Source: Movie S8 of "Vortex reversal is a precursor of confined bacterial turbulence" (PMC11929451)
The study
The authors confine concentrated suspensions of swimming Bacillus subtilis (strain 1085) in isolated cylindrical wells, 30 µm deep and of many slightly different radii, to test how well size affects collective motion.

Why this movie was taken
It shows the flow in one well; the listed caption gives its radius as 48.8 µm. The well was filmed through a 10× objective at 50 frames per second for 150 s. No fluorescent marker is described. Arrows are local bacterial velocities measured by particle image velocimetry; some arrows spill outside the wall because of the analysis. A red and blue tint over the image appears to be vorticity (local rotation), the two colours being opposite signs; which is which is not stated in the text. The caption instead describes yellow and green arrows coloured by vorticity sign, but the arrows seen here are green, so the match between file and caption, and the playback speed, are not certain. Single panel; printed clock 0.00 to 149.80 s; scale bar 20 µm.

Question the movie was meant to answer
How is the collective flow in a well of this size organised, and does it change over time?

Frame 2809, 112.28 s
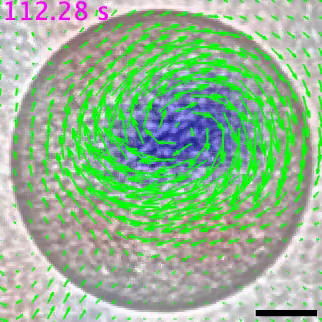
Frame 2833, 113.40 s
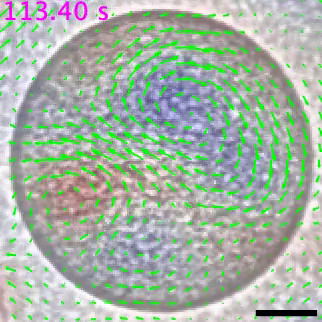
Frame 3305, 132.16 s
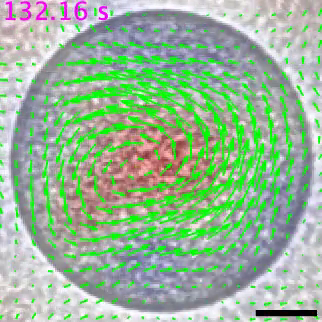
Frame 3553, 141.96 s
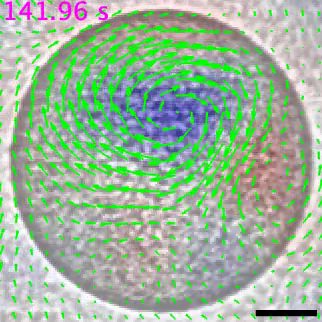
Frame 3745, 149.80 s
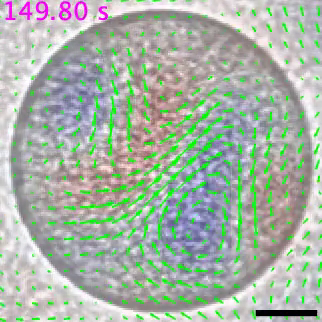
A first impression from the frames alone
Well-wide vortices split into two like-signed halves, and the opposite rotation starts in the gap. Seen: the elongated counterclockwise core at 132.16 s has become two counterclockwise swirls by 132.72 s, placed roughly along the former long axis (lower left and right). By 133.84 s clockwise vorticity lies between the weakened remnants. Similar steps occur when counterclockwise rotation divides at 8.40 s before the flip near 12 s, and when the clockwise core breaks into off-centre patches at 26.60-27.16 s with faint counter-rotation in the middle, which becomes a swirl by 27.44 s. Inference: splitting followed by growth in the gap may be a repeated reversal route. Two adjacent like-signed swirls shear the suspension between them, and the aligned stream may bend there. It is not the only route: at 112.84-113.40 s the opposite swirl forms beside a bending jet near the wall.

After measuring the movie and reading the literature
Split swirls are a minority reversal path
In a well of turbulently swimming bacteria, one big swirl sometimes breaks into two like-turning halves with the opposite turn between them, but only 5 of 13 full reversals began that way and no link beyond chance overlap of flow patterns could be shown.

A crowd of swimming Bacillus in a round well tends to form one well-wide swirl, and in larger wells it keeps reversing. The first reader proposed how: the swirl stretches, divides into two halves turning the same way, and opposite rotation starts between them.

What could not be tested comes first. No measurement here shows cause; shear between the halves was never measured, and the chance tests often missed coupling that was deliberately injected.

What is seen: at 132.16 s one elongated counterclockwise core fills the well; by 132.72-133.00 s there are two counterclockwise swirls with clockwise vorticity in the gap. But the gap rotation itself divides, giving a four-lobed pattern at 134.1-134.4 s, the centre turns counterclockwise again, and a well-wide clockwise swirl forms only at 135.2-136.1 s. The supporting examples are weaker: at 8.40 s the opposite swirl is at the rim and the halves rejoin; at 27 s three patches form and the counter-rotation is brief.

In this well, 5 of 13 full reversals began between two old-sign lobes; in a similar well, 5 of 14. A looser measure at the centre gives 11 of 20 and 8 of 16, the proportion also produced when angular flow components are shifted independently in time. Split events are no commoner than in such surrogates, and only 6 of 13 and 3 of 13 were followed soon by an opposite core. Core elongation did not predict loss of the core.

Against my chance-overlap reading: the four-lobed part is slightly raised at flips here (1.16x, P=0.05) and the axis is kept (19 versus 34 degrees), and the two-lobed part is raised in the second well (1.24x, P=0.04). The first two effects do not repeat clearly in the second well, nor the last here, and many tests were tried.

The simplest account, by inference, is geometric: when whole-well rotation fades through zero while a four-lobed part is present, two halves and an opposite gap appear.

The source paper already treats reversals as the interplay of these components, and Fig. 1F pictures two like-signed lobes near a reversal. It does not classify routes in the passages read. The file is not the captioned four-vortex well: its size and spin trace match Fig. S5, the 49.5 um turbulent well, described as chaotic. Literature searches found no splitting route. A real but ordinary detail.

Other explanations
1. Causal route: two like-signed swirls shear the suspension between them and bend the stream into the opposite swirl (first reader), about 15%. For: seen at 133 s; 5/13 new cores begin between old lobes; 6/13 split events followed by an opposite core; axis retention and n=2 hint in the main movie. Against: 8/13 reversals not flanked; no excess over null; 133 s gap rotation breaks up before the reversal; 8.40 s and 27 s do not follow it; axis retention absent in the second well. Shear itself untested.
2. The paper's nonlinear n=0/1/2 resonance persisting in the turbulent well, about 17%. For: quadrupole at 134 s; raised n=2 or n=1 at flips. Against: no n=1/n=2 anticorrelation over whole movies (r=0.01 main, 0.07 sm07), though that used tint vorticity, not the paper's velocity energy, and sm07 is probably the very well where the paper reports antiphase over 8 s, so this measure may be insensitive.
3. Display or PIV artefact, about 3%. Against: no repeated frames, arrows and tint agree over successive sampled frames, absent in the steady well. Raw unlabelled images were not available for independent velocimetry; PIV smoothing is heavy (SI p. 6).

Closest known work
Nearest, opened: PMC11929451 (source). Same: same wells, reversals attributed to interaction of n=0,1,2, four-vortex pulsations, chaos at 49.5 um. Left as new: only an event count of where new swirls begin (5/13, 5/14 flanked) and null tests.
PMC6203773 (opened, keyword passages): B. subtilis vortex lattices with random spin switching modelled as noise-driven escape; no vortex splitting in passages found.
PMC5440851 (not opened, search abstract): onset of meso-scale turbulence in active nematic channels; different geometry.
PMC5095218 (not opened, search abstract): semen in an annulus with rotation oscillations.
Five searches found no paper on a splitting route; searches match titles and abstracts only.

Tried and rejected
Repeated frames: none. Same well shown in another file: image correlation at most 0.28 with sm04 and sm05; sm07 best tint match 0.94 was not checked for alignment, but same-time values are low and the frames viewed differ. First assumption that this is the four-vortex well dropped after geometry and Fig. S5. Controls: detector gives 0 in the steady well and finds 133.0 s. Surrogate test given a positive control, which showed low power; amplitude test added, power still low for modest coupling. Whole-movie n=1/n=2 antiphase not found in either large well. Not run: independent velocimetry, a causal test of shear, an axis P value, all 7 of 7 frames, wells beyond three others.

